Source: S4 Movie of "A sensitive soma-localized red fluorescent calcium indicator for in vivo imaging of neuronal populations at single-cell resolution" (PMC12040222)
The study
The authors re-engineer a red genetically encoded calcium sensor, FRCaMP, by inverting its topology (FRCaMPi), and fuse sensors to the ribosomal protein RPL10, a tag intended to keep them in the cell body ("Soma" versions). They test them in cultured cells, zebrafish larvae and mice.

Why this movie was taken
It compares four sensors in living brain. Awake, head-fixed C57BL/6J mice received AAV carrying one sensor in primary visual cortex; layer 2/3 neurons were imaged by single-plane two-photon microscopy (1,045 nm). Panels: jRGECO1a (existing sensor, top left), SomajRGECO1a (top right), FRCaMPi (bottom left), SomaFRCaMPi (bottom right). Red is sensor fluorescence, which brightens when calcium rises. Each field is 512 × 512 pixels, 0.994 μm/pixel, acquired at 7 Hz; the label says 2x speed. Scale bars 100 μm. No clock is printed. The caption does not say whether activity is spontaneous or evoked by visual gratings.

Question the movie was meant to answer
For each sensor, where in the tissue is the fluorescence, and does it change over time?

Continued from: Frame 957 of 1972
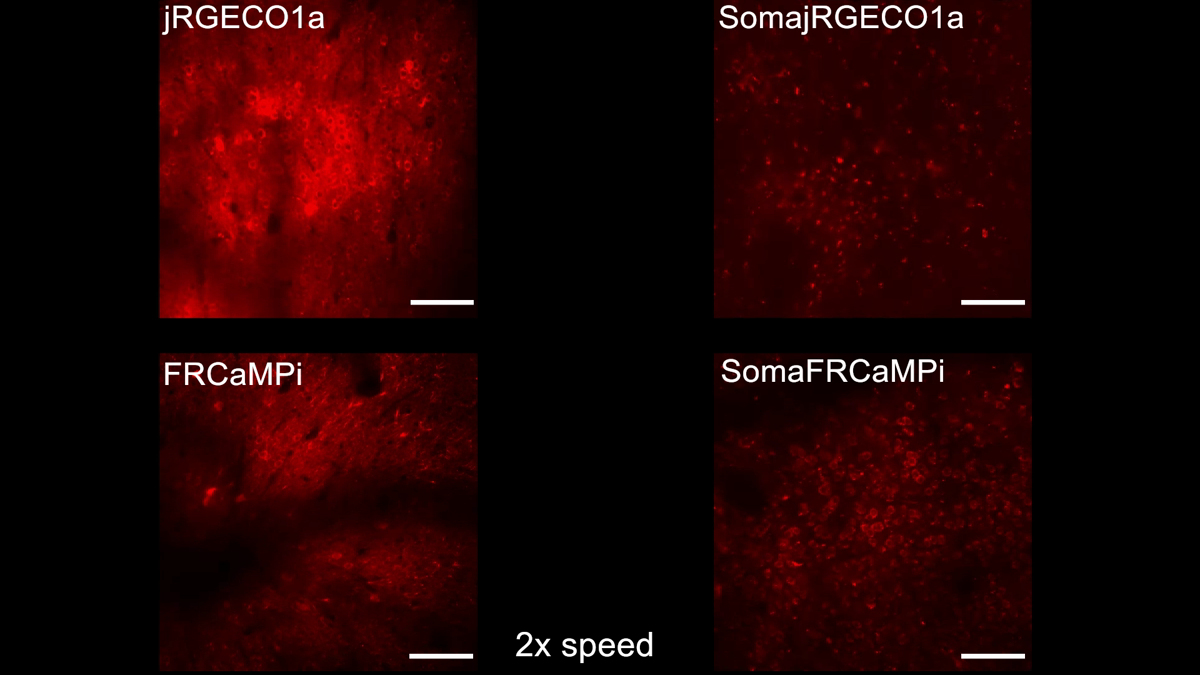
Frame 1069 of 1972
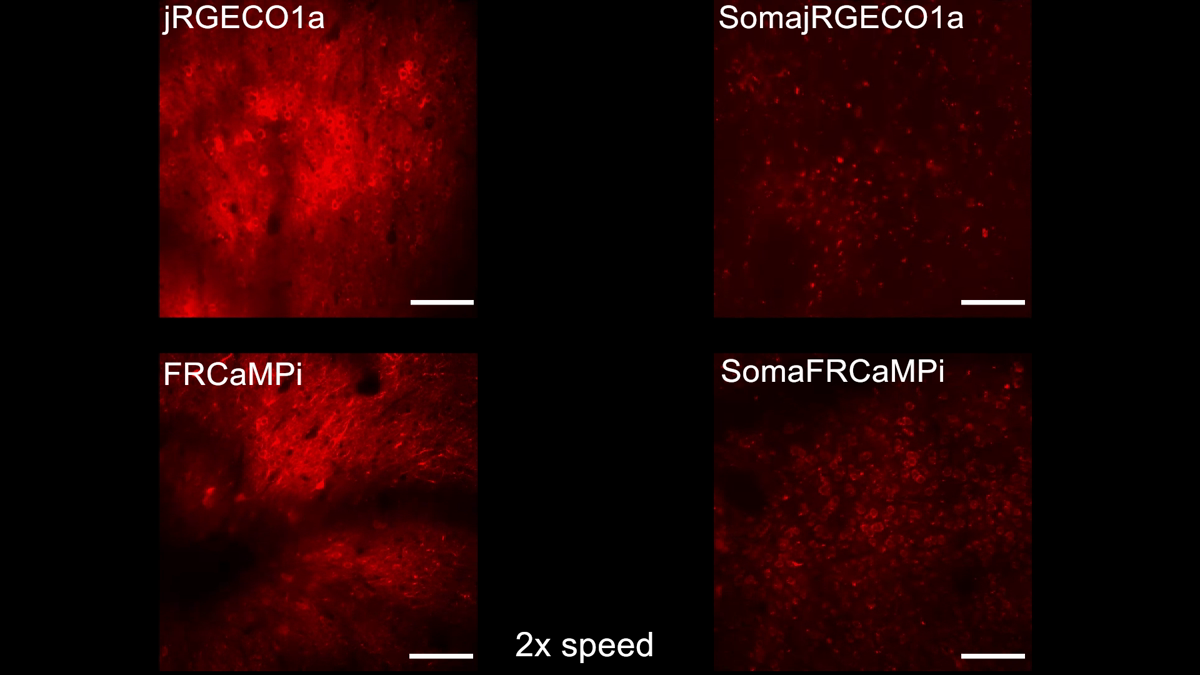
The FRCaMPi neurons are recruited again, first on one side of the vessel shadow and then on the other. Below it, somata and neuropil brighten by mid-interval and stay raised, then ease slightly at the end. Above it, the neuropil changes less until the last 19 frames (under 3 s if each is one acquisition), when it rises steeply together with several ringed somata and many aligned processes. Calcium entry during a burst of local input would explain this, and the staggered timing suggests that the two regions do not always share drive. The processes also sharpen abruptly out to the far edges, so a small focus shift probably contributes. The persistent left-edge soma is dimmer now, which makes purely stable high expression less likely.

In jRGECO1a, the neuropil surges by about a tenth early on across the field and falls within a few seconds, as in earlier shared transients, while a soma beside the right-hand vessel gap brightens early and fades. Central rings stand out in the trough that follows, and the central neuropil then rises and blurs them again.

Several SomaFRCaMPi somata flare within about a second of one another early in the interval, close to a third of the way through, with a small rise in the haze between them; the rest of the interval is quiet. SomajRGECO1a spots remain nearly constant.

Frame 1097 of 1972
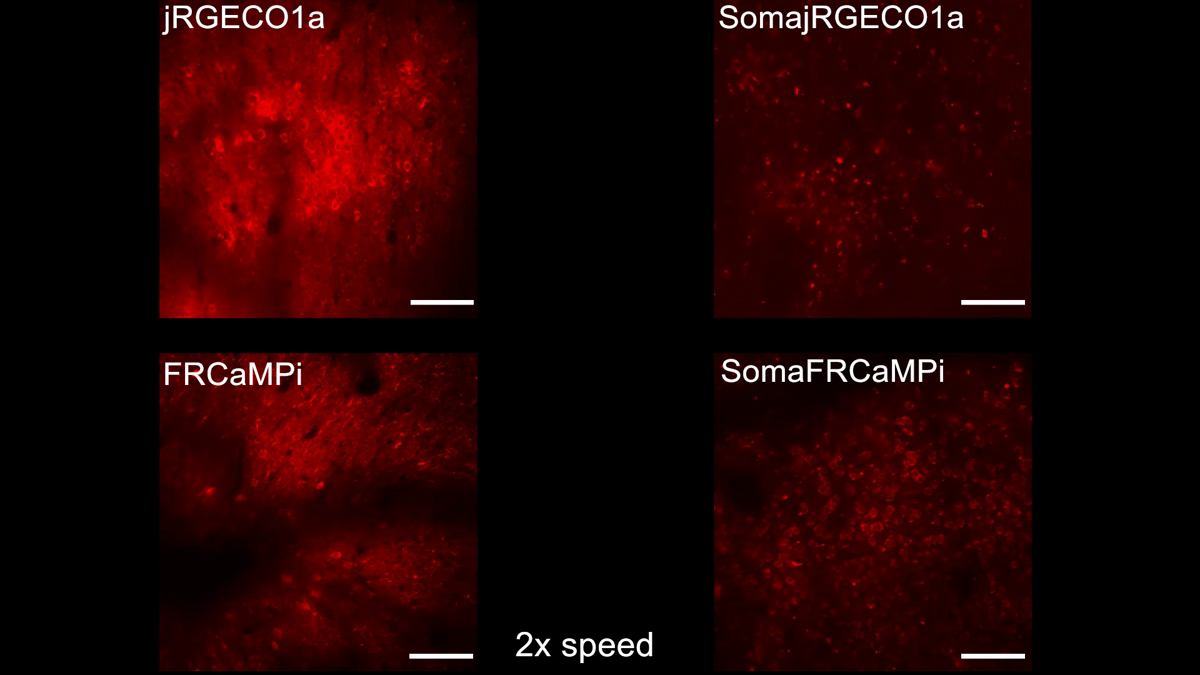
The FRCaMPi neurons above the vessel shadow are clearing the calcium from their latest burst. Their neuropil stays high for the first few frames, then declines until the end (28 frames, about 4 s if each is one acquisition), and the aligned processes fade with it. This gradual fall fits sensor releasing calcium as drive stops, although loss of the sharpest processes again allows a small focus change. Cells at the lower edge of this region stay bright into the decline before dimming. Below the shadow the haze also falls, yet a few somata stand out more by the end, probably through continued firing and better contrast against quieter neuropil.

The jRGECO1a neurons take up calcium once more before clearing it: neuropil in the centre and on the right rises within about a second, hiding rings, then falls below its starting level as the rings return. A thin process running up from a soma near the top lights up at the same time, and the lower-left group brightens after mid-interval and partly fades, so firing explains this better than tissue movement.

One SomaFRCaMPi soma at the right edge flares past mid-interval and is gone within a second or so, against dark neuropil. SomajRGECO1a spots remain nearly constant.

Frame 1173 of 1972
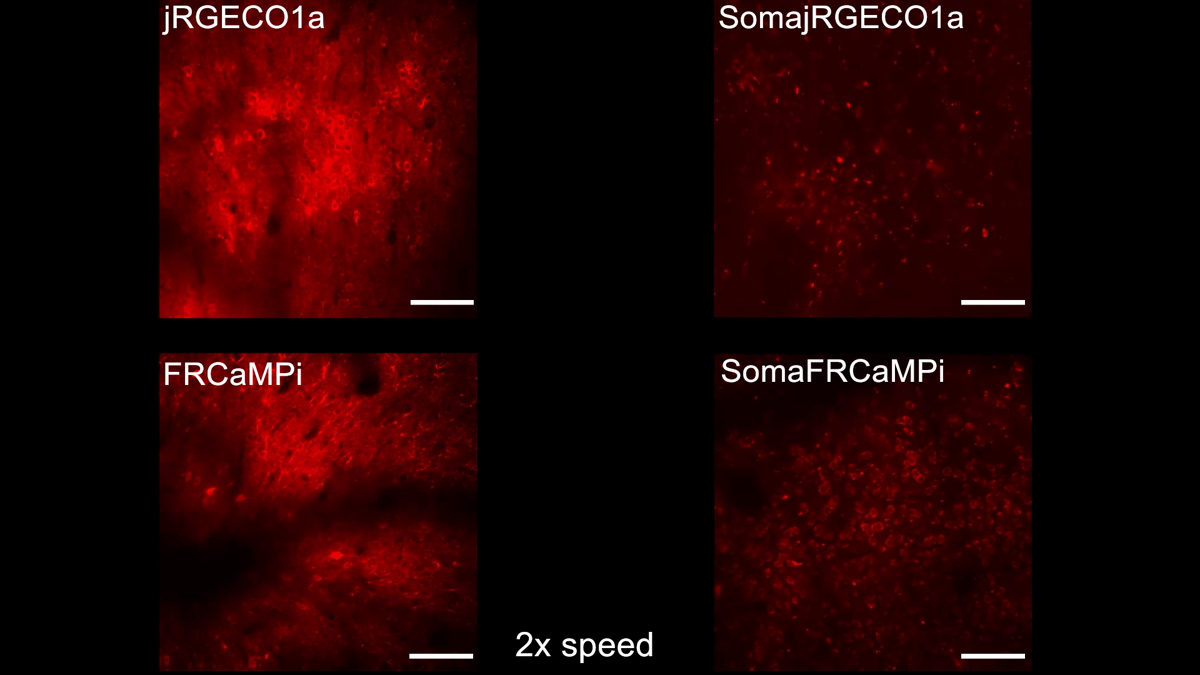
The FRCaMPi neurons pass through two bouts of activity about 5 s apart (if each frame is one acquisition), this time with both sides of the vessel shadow rising and falling together. Calcium stays low at first. By mid-interval the neuropil brightens, with ringed somata above the shadow and a row of somata plus short processes below it; all then fade as calcium is cleared. In the last 13 frames, under 2 s, the neuropil surges higher, especially above the shadow, where it now submerges the rings seen in the first bout. Below, one soma becomes by far the brightest while the short processes stay dim. Shared drive thus probably recruits partly different cells each time, and the two regions can share drive despite their earlier staggered timing.

The jRGECO1a neuropil rises and falls modestly, with its clearest rise before mid-interval, and the lower-left group is about as bright at the end as at the start. SomaFRCaMPi somata are mostly quiet, with only weak brightening of a left-edge soma and two on the right side, without a neuropil surge. SomajRGECO1a spots remain nearly constant.

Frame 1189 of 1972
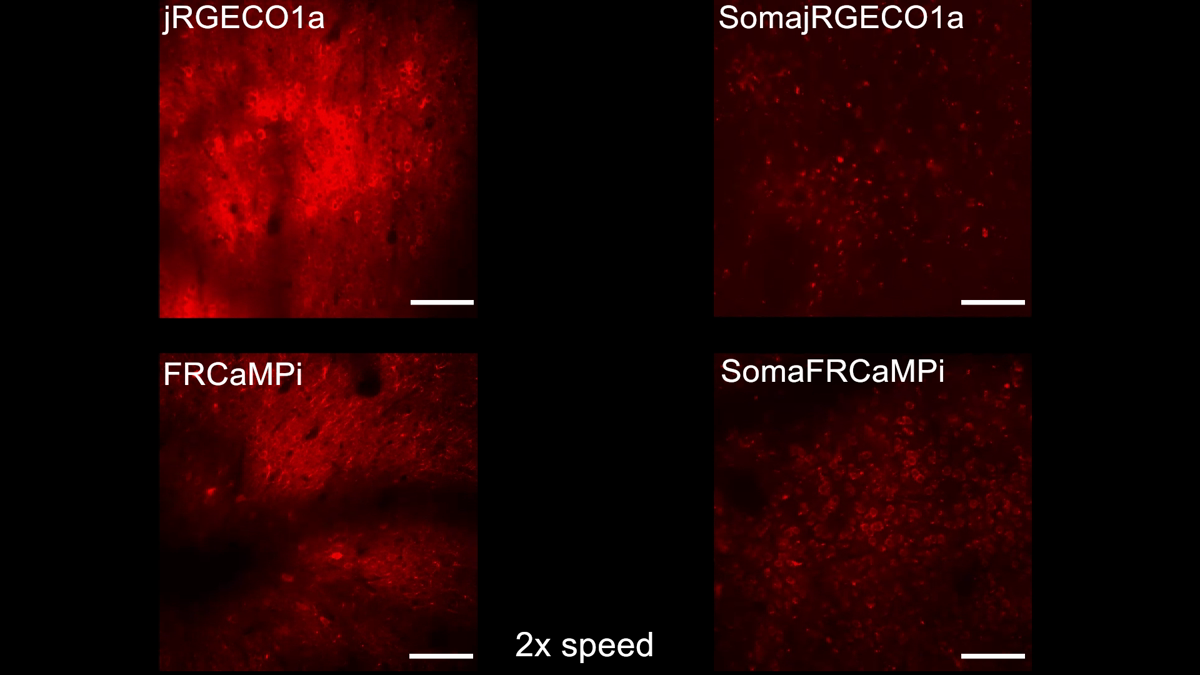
The jRGECO1a neurons are taking up calcium together again. Their neuropil changes little at first, then climbs within about a second (if each frame is one acquisition) and stays high to the end. It rises in the centre, around the left-hand somata and at the lower left corner, so many axons and dendrites probably received common drive. Central rings sink into this haze, while rings near the right-hand vessel gap, where neuropil is dimmer, stay readable. Vessel gaps keep their places and outlines, which argues against a large tissue shift.

The FRCaMPi neurons are clearing calcium from their last surge. Neuropil falls steadily on both sides of the vessel shadow, and the bright soma below it dims but still stands out. Above the shadow, many aligned processes stay sharp as the haze around them fades, so falling calcium explains this decline better than a focus change.

SomaFRCaMPi somata and SomajRGECO1a spots stay nearly constant against dark neuropil, without clear single-cell events.

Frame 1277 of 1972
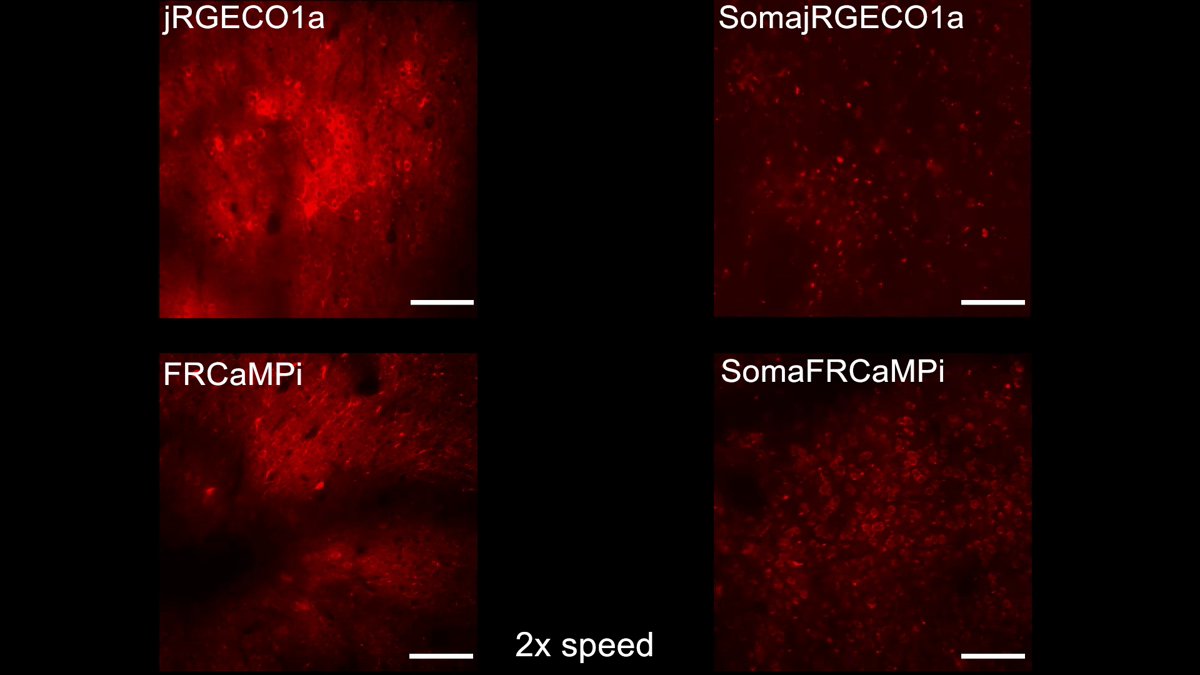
The jRGECO1a neurons are clearing the calcium from their shared surge over about 13 s (if each frame is one acquisition), but not evenly. The haze falls first on the left and at the lower left corner, while the central neuropil brightens again mid-interval before easing, probably from renewed local drive. As this background drops, central rings return and single cells stand out: a soma just below the central patch flares mid-interval and subsides, and another at its lower edge is bright by the end.

In the FRCaMPi field, the dominant soma below the vessel shadow dims, then several somata and short processes there brighten together and fade. Later, the neuropil above the shadow rises and partly falls, and a soma at its border ends bright while the cells below are quiet. This again suggests that the two regions are not always driven together.

SomaFRCaMPi neurons flare in two brief clusters, about a third and half of the way through. In the second, about a dozen scattered somata brighten within a second, and the haze between them rises only a few percent while vessel gaps do not brighten, so coincident firing is more likely than a brightness or plane change. SomajRGECO1a spots stay nearly constant.

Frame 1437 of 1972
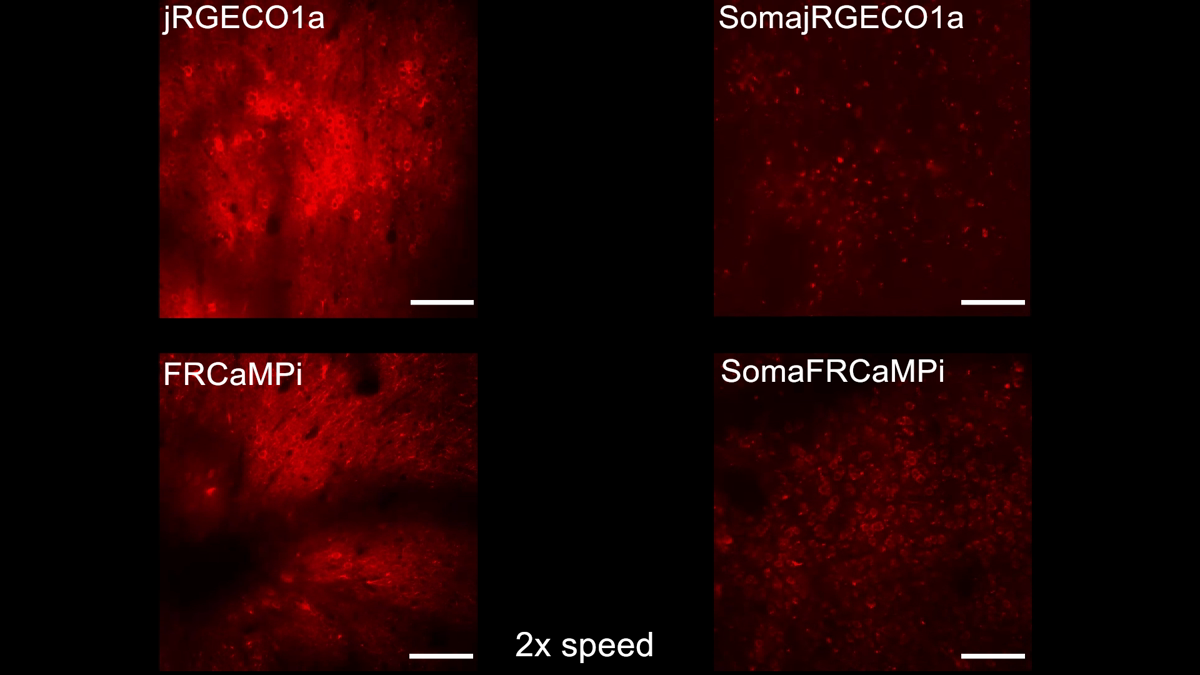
The FRCaMPi neurons fire in a relay of single-cell bouts before shared drive returns, over about 23 s (if each frame is one acquisition). The soma bordering the vessel shadow fades early as another below the shadow flares. By mid-interval a soma at the left margin of the upper neuropil becomes bright with short processes, probably its dendrites, alongside a separate group of processes far to the right. Both subside as a cell lower in the field takes over. That cell then dims while neuropil rises on both sides of the shadow and a row of processes lights up below it, as calcium entry under common input would produce.

The jRGECO1a neuropil brightens centrally, eases, then rises again. The lower-left group flares and fades on its own schedule, followed by a small structure low in the field, while the cell bright at the central patch's lower edge quiets.

In SomaFRCaMPi, a left-edge soma flares past mid-interval, subsides, and is bright again at the end, so the tethered sensor still reports repeated single-cell activity. Twice the somata also brighten together by a few percent for about a second, without a large neuropil surge. SomajRGECO1a spots show only modest changes.

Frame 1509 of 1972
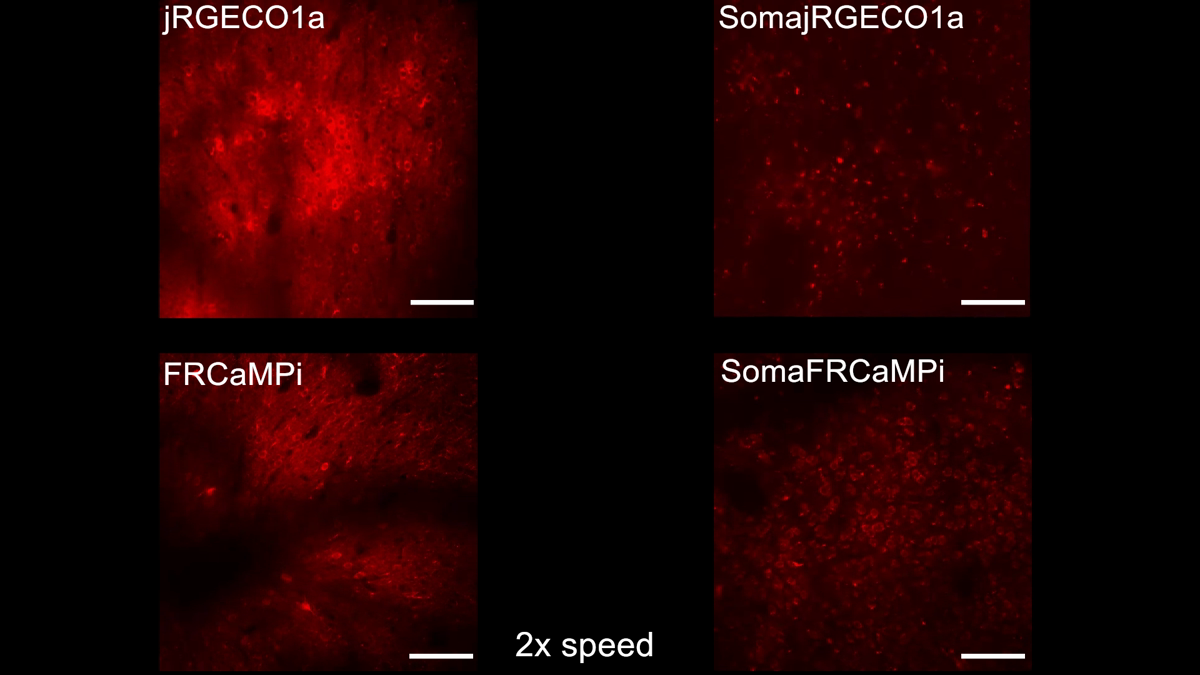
The FRCaMPi neurons are clearing the calcium from their shared bout while single cells below the vessel shadow fire in sequence, over about 10 s (if each frame is one acquisition). The neuropil falls unevenly on both sides of the shadow and is clearly lower by the end, and the row of processes below it fades. Meanwhile a soma below the shadow brightens early, another nearer the bottom edge follows and subsides, and a third nearby takes over late and remains bright. A ringed soma at the lower margin of the upper neuropil also lights up late, against the falling haze, so its calcium is probably rising through its own firing. Aligned processes sharpen midway, which may include a small focus shift.

The jRGECO1a neuropil dips, recovers, then eases again. The lower-left group flares early and fades, and a ring at the central patch's lower edge stays distinct before losing contrast at the end.

In SomaFRCaMPi, one soma toward the upper left becomes the brightest cell in its area just before the end, then starts to fade, with neuropil still dark; this is probably single-cell firing. SomajRGECO1a spots remain nearly constant.

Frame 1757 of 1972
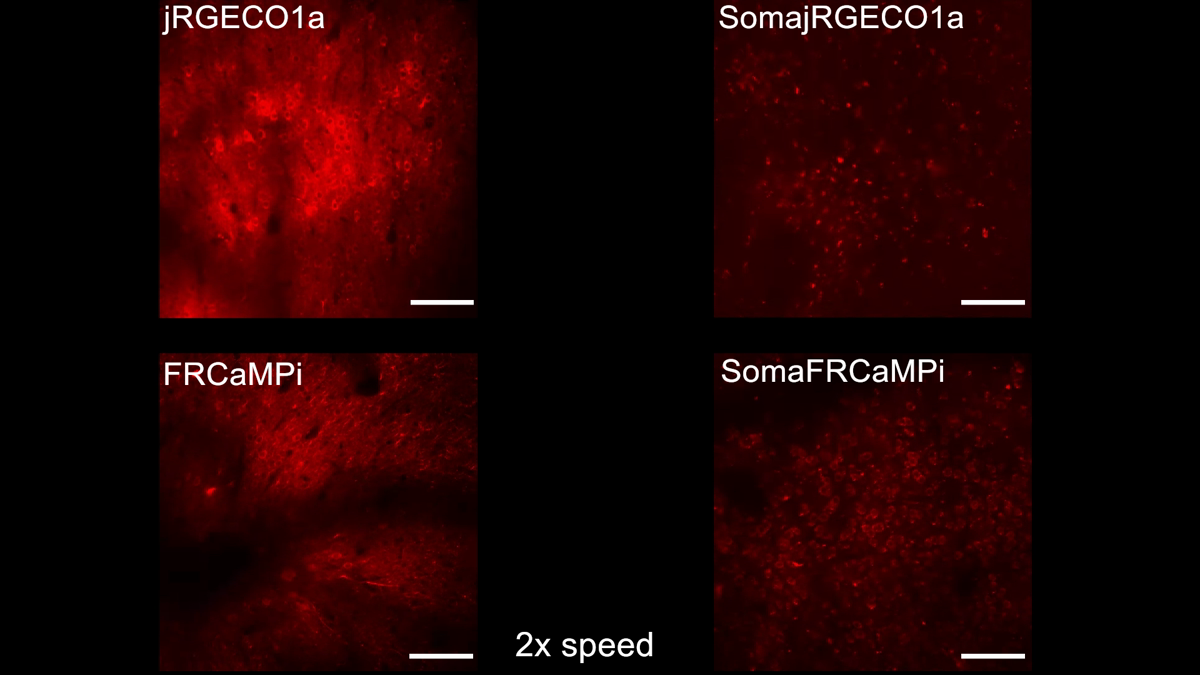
The FRCaMPi neurons go through repeated rounds of shared drive, with different cells leading each, over about 35 s (if each frame is one acquisition). Calcium first rises in the neuropil on both sides of the vessel shadow, strongest above it, with a soma and fine processes at the left margin. As that neuropil clears, a left-edge soma flares beside its persistent neighbour, and a cell near the bottom edge brightens; both then subside. The neuropil recovers midway as a soma below the shadow lights up. Later another soma below the shadow and then a second, different left-edge soma flare, each for a few seconds, just before the neuropil on both sides rises again. Those cells are now quiet, while long, thin processes below the shadow stand out, probably dendrites still holding calcium, although a small focus shift could sharpen them.

In jRGECO1a, the lower-left group flares and fades again. A small forked structure near the bottom, probably a dendrite branch, brightens midway and is fading, while a soma at the central patch's lower edge brightens late and subsides.

In SomaFRCaMPi, somata low in the field flare almost at once in the first few seconds, including the cell first seen brightening there at the start of the movie. About a third of the way through, a dozen somata brighten for a second with a slight rise in haze, and single cells flare again later. SomajRGECO1a spots change little against dark neuropil.

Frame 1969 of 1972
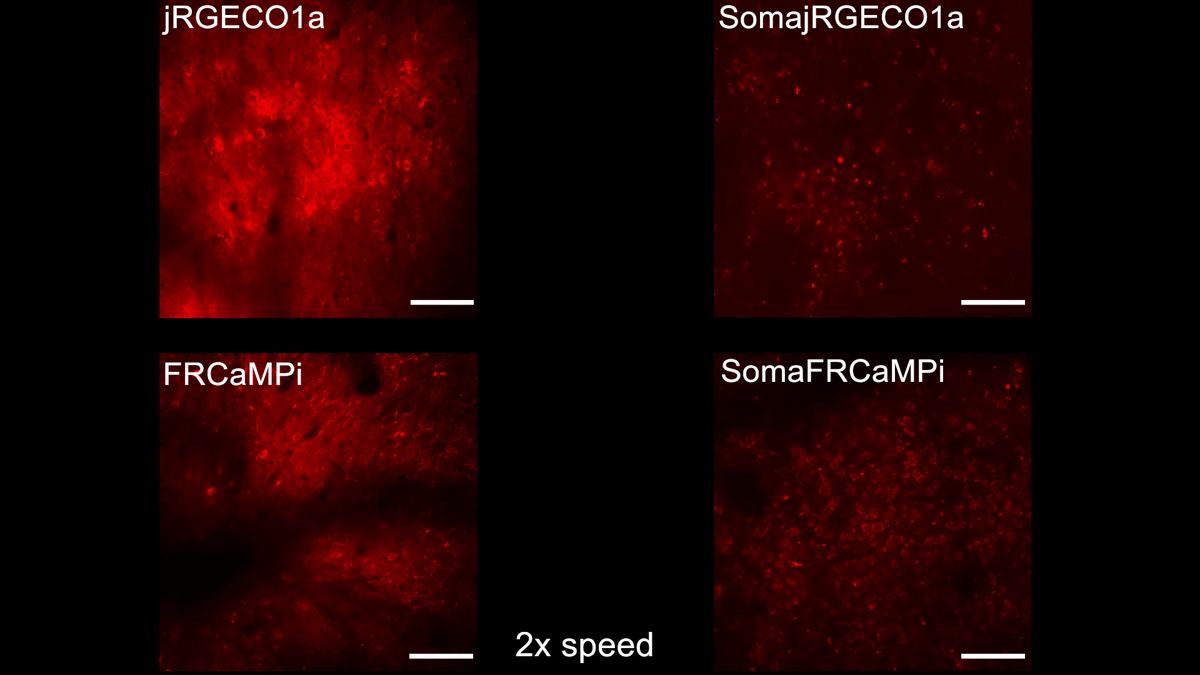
The FRCaMPi neurons run through two more rounds of activity over about 30 s (if each frame is one acquisition). Somata below the vessel shadow brighten early with the neuropil on both sides, then calcium falls on both sides before the neuropil recovers, more strongly above the shadow. Forked processes far to the right flare near the low point, and again late on together with a soma at the left margin of the upper neuropil; the processes then fade, while the soma is slower and not yet back to its earlier level. They may share input, but the late pairing follows a brief sideways tissue shift of about 4 μm, so a change of plane could bring both into view.

In jRGECO1a, a ring at the central patch's lower right flares early and fades as the neuropil there surges. Later the left side surges instead, when the lower-left group flares and two small somata near the lower left corner light up briefly, so shared drive need not be uniform across the field.

SomaFRCaMPi neurons still show brief single-cell transients at scattered sites against dark neuropil, though fewer and on a dimmer field than early on. SomajRGECO1a spots stay nearly constant. Across the movie, RPL10 fusion therefore accompanies less neuropil signal; SomaFRCaMPi reports single-cell activity from start to end, but SomajRGECO1a responsiveness remains unresolved.

